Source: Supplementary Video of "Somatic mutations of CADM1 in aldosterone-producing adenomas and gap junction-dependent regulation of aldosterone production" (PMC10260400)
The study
The authors found somatic mutations of the cell adhesion gene CADM1 in aldosterone-producing adenomas of the human adrenal. They test what these do in human adrenocortical H295R cells, including to gap junctions, the channels that form when half-channels on two touching cells meet.

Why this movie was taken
It is part of setting up a live assay for gap junctions. One pool of H295R cells was transfected with the gap junction protein GJA1 (connexin 43) tagged with mApple (red), another with GJA1 tagged with Venus (green). The pools were mixed, reseeded together and filmed on a spinning disk confocal microscope about 48 h later. The caption mentions no CADM1 construct or drug. Yellow means red and green overlap; the paper reads yellow where a red and a green cell meet as a gap junction plaque. Untransfected cells would not be visible. Single panel, 13 frames; the frame interval is not given and the frames shown have no clock or scale bar.

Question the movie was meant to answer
How does tagged GJA1 from two neighbouring cells behave over time, at their contact and inside each cell?

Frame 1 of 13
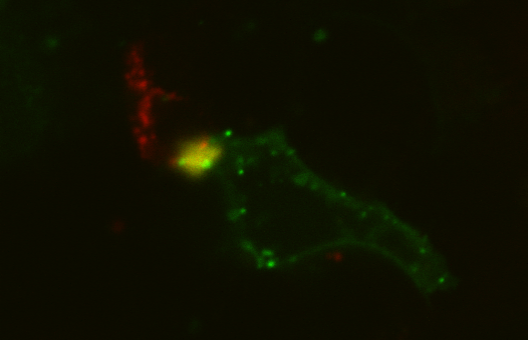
Two H295R adrenocortical cells meet here, each supplying its own tagged connexin 43 to a shared junction. From other work, six GJA1 subunits form a half-channel, which travels in vesicles to the plasma membrane, diffuses there and docks with a partner on the next cell. Docked channels cluster into plaques that pass ions and small messengers. Connexins last only about 1 to 5 h: new channels join at the rim, while older central patches are engulfed with both membranes into one of the cells (PMC4896261). Because each cell carries a different tag, the assay can follow both halves of the junction and show whether they move or are internalised together.

At the start, a large plaque seems already established: mApple and Venus overlap in a broad, blurred patch where the cells meet, probably a contact seen tilted, face-on or out of focus. The GJA1-Venus cell also shows label along its outline and in bright puncta, while the GJA1-mApple cell shows mostly clustered puncta, perhaps secretory or endocytic compartments. Venus-rich and mApple-rich spots lie on or beside the plaque; one frame cannot tell delivery from removal. An mApple spot near the Venus cell's far side lies just outside its membrane and has no matching Venus spot, so it is unlikely to be junction taken up by that cell; it may belong to another, dimly labelled cell. Overlap alone does not prove that channels are docked or open.

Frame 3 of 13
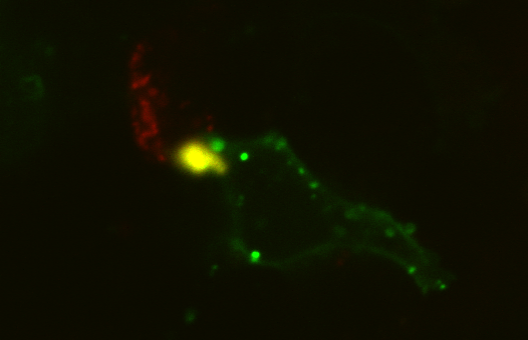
The shared junction behaves as a unit: mApple and Venus brighten together in one step and keep nearly the same ratio, and by now a dimmer tongue carrying both tags reaches toward the Venus cell. Matched movement of both halves is what docked channels should show, since neither cell can shift its half alone. The brighter core need not mean compaction or added channels: the plaque's footprint does not shrink, its blurred edge sharpens as it brightens, and both tags already clip at the centre. The contact has more likely tilted, folded or come into focus, stacking more membrane in the optical section. The tongue could be an early invagination into the Venus cell, but it remains attached, so no internalisation is shown.

Around this stable contact, GJA1 compartments rearrange between frames. A rounded Venus-only body now sits beside the plaque, and the Venus cell holds fewer, brighter puncta in places, perhaps through vesicle clustering or fusion. Lacking mApple, these are not evident pieces of shared junction. The mApple cell's compartments also reshuffle, with a few small puncta near the contact, but their direction of travel remains unclear.

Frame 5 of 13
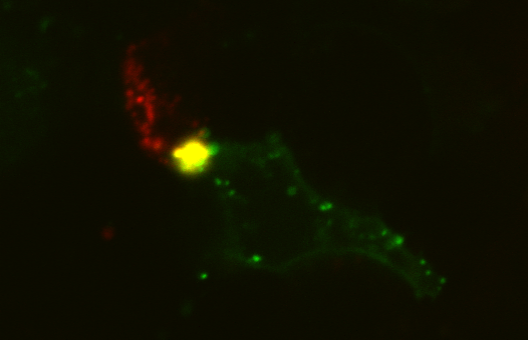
The junction keeps its place while its edges change: the tongue toward the Venus cell is gone by the next frame, and the plaque then becomes a lobed mass with a small dual-tagged knob facing the mApple cell. No separate dual-tagged vesicle appears in the Venus cell, so the tongue was more likely a fold of flexible contact membrane that drew back or left focus than an early internalisation. The knob could be a bud into the mApple cell, but it is still attached. Both tags remain clipped in the core, so brightness cannot show whether channels were added.

GJA1 compartments on both sides shift faster than the plaque. The rounded Venus body stays docked at its edge. Two fainter, ring-like Venus bodies appear just beyond the Venus cell's outline, along the plaque's mApple-cell side; one remains, and an mApple punctum comes to overlap it, perhaps by chance or as a small membrane exchange. Larger, brighter mApple puncta gather near the contact, and small Venus puncta appear along the Venus cell's near edge; neither is seen fusing with or leaving the plaque.

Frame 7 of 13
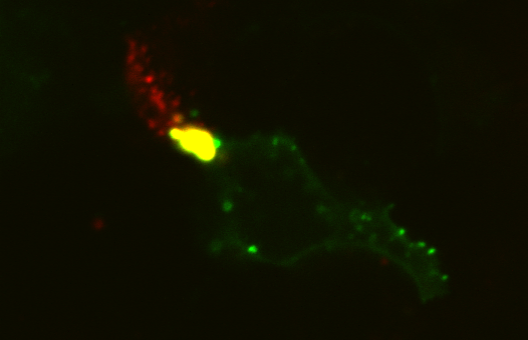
The junction is stretching along the axis between the two cells, as if the contact membrane were being pulled or tilted: the compact plaque becomes an elongated, sharp-edged body, and both tags change shape together, as expected of docked half-channels. Its knob toward the mApple cell persists and is now a blunt, broad-necked lobe. Persistence makes a real bulge more likely than flicker, and an early invagination into the mApple cell is possible, but the lobe is still continuous with the plaque. The crisper edge suggests some of the change is refocusing. At the opposite end a faint patch with both tags now lies just off the plaque toward the Venus cell, too blurred to tell a bud from out-of-focus contact membrane.

mApple compartments crowd against the lobe, then spread out again, so delivery there is not established. A small body carrying both tags now lies among them, apart from the plaque; a Venus-only body, also beyond the Venus cell's outline, sits nearby. Most mApple puncta here have no detectable Venus, so signal leaking between tags does not explain the dual body. The mApple cell makes no Venus-GJA1 of its own, so this is probably a junction fragment it has taken up, although no detachment was seen and a body above or below the cell remains possible. In the Venus cell, the row of small puncta near the contact fades and a larger, ring-like body appears deeper, perhaps an endosome.

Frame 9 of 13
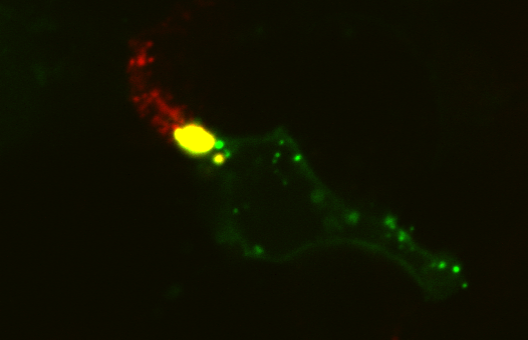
The junction now appears to be shedding a piece of itself toward the Venus cell, the clearest candidate here for internalisation. The plaque first tapers to a dual-tagged tip on that side, then rounds up, and a bright, separate body carrying both tags, about a quarter of the plaque's length, sits just off that end. Docked half-channels are not known to separate readily, so a cell that engulfs part of a plaque takes its neighbour's GJA1 too, as a double-membraned vesicle (an annular junction); mApple at the Venus cell's edge fits that. The pinch itself falls between frames, however. A faint dual-tagged patch already lay at this edge, so a body moving into focus remains possible, although a faint patch is still there beside the bright body; the body could also still be outside the cell or tethered out of plane.

The lobe toward the mApple cell shortens into the plaque, so it did not visibly bud. The small dual-tagged body on that side first blurs beside the plaque and is then barely detectable, as if leaving focus; its loss from view does not count against earlier uptake. The Venus-only body stays beside the plaque, still without evident mApple. Farther away, more of the Venus cell's bright GJA1 puncta now lie in the process pointing away from the junction, so that cell may be moving GJA1 there.

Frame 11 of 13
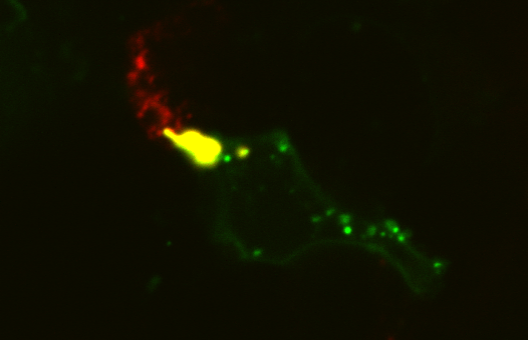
The Venus cell now appears to be carrying a piece of the shared junction inward, which strengthens the case for internalisation. The single dual-tagged body first moves from about one to two of its own widths off the plaque edge, dimming and blurring as if leaving focus; it then sharpens inside the Venus cell's outline, displaced sideways and keeping that gap because the plaque broadens after it. That makes a body still outside the cell less likely, though an out-of-plane tether or a swap of bodies between frames is not excluded. mApple-GJA1 made by the neighbour would then be riding in the Venus cell, perhaps on motor-driven tracks. Its inner side is now Venus-rich: it may be meeting a Venus-only endosome, or it may have moved between exposures of the two channels. The rounded Venus body beside the plaque first flattens against its edge, then is no longer distinct as the plaque spreads over its place, leaving a smaller Venus-only spot nearby.

The plaque sends a narrow dual-tagged finger among the mApple compartments. Pulling on the contact membrane or a new invagination could do this; it remains attached. A dual-tagged body reappears on that side in nearly the same place as one two frames earlier, then gives way to a fainter Venus spot farther out among the mApple compartments. Repeated sightings favour junction material within the mApple cell, but its origin was not seen.

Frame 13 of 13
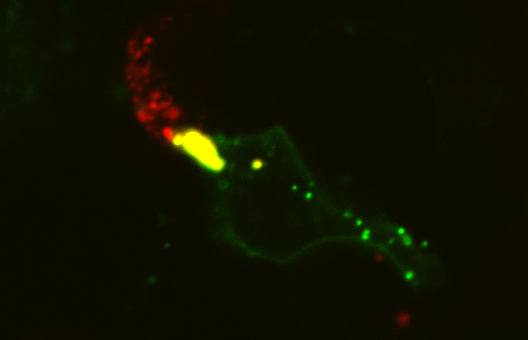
The Venus cell keeps hold of its dual-tagged body and carries it deeper, so internalisation of shared junction is now the best reading. The body blurs, then sharpens into a compact spot between three and four of its own widths from the plaque, with both tags still together, as expected if docked half-channels were engulfed as one unit. Its Venus-rich inner side is gone, so last note's possible endosome meeting finds no support; motion between channel exposures fits better. Fusion with a lysosome and degradation would be the usual fate, but neither is shown.

On the other side, the plaque's finger thickens, then becomes a rounded knob on a narrowed neck, with a bright mApple punctum against it. This could be a bud forming into the mApple cell, but it remains attached. Well away from the plaque, a distinct dual-tagged body lies among the mApple compartments, and a dimmer, ring-like one is still at almost the same place in the next frame. The mApple cell therefore probably holds internalised junction as well, though a weakly Venus-labelled cell on its far side could have supplied that Venus-GJA1. The main plaque reshapes yet persists, so any loss is piecemeal. The small Venus-only spot beside it is gone, its destination unseen.

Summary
Two H295R cells each supply tagged GJA1 half-channels to a shared junction. Docked channels, clustered in a plaque, should move as units, and a cell removing them must engulf both membranes. Times are frame numbers because no interval is given.

At frame 1 the cells already share a dual-tagged plaque. It brightens in both tags at frame 2 and is clipped from then on, so focus and saturation prevent reading this as compaction or added channels. By frame 7 it is elongated, with a lobe toward the mApple cell. At frame 9 a separate dual-tagged body lies at the Venus-cell end. By frame 11 it is inside that cell's outline, and by frame 13 deeper still, more than three of its own widths from the plaque, with both tags together. The likely event is internalisation of a junction fragment as an annular junction. Smaller, dimmer bodies carrying both tags also recur on the mApple cell's side (clearest at frames 7, 10 and 12). The main plaque persists, ending with a narrow-necked knob toward the mApple cell. Single-tag GJA1 compartments rearrange throughout, but none is seen fusing with the plaque.

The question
The movie answers partly. At the contact, both tags form one persistent plaque that reshapes together (frames 1 to 13), consistent with docked GJA1. Inside the cells, single-tag GJA1 occupies mobile puncta and, in the Venus cell, ring-like bodies; mApple compartments become brighter and more crowded beside the contact. The clearest result is a dual-tagged body beside the plaque at frame 9 and inside the Venus cell at frames 11 and 13, probably carrying the neighbour's mApple-GJA1. The pinch-off falls between frames, and one optical plane cannot exclude a tether or a different body entering focus. Delivery to the plaque, degradation, turnover rate and channel opening are not shown, and one cell pair cannot establish how typical this is.

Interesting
Uptake may run both ways. The Venus cell's body is the best followed, but Venus-GJA1 also appears in small bodies among the mApple compartments, which hardly any other mApple puncta show, so signal leaking between tags is unlikely. I am fairly sure these bodies carry Venus, less sure they came from this plaque: a dim Venus-labelled cell lies on the mApple cell's other side. Score many isolated pairs with tags swapped, using fast z-stacks and a membrane marker.

The plaque repeatedly protrudes toward the mApple cell (frames 5 and 7), shortens near frame 9, then forms a finger (11) and a necked knob (13). This could be stalled invagination or cytoskeletal pulling; in Sertoli cells, actin cables of the donor cell attach at the plaque edge and help it invaginate (PMC10399049). I am fairly sure of the shape change, unsure of its cause. Image clathrin, dynamin and actin, inhibit each, and use electron microscopy to see whether the knob is double-membraned.

Venus-GJA1 puncta become sparse at the corner of the cell where they clustered at frame 1, while punctate signal in the process farthest from the junction rises about fivefold by frame 13. mApple compartments do the reverse, with signal beside the contact rising about threefold or more. The two cells may route GJA1 differently, though focus drift and the plaque's shift toward the mApple compartments could contribute; confidence is low. Track puncta in three dimensions with Rab and lysosome markers, with and without microtubule disruption.

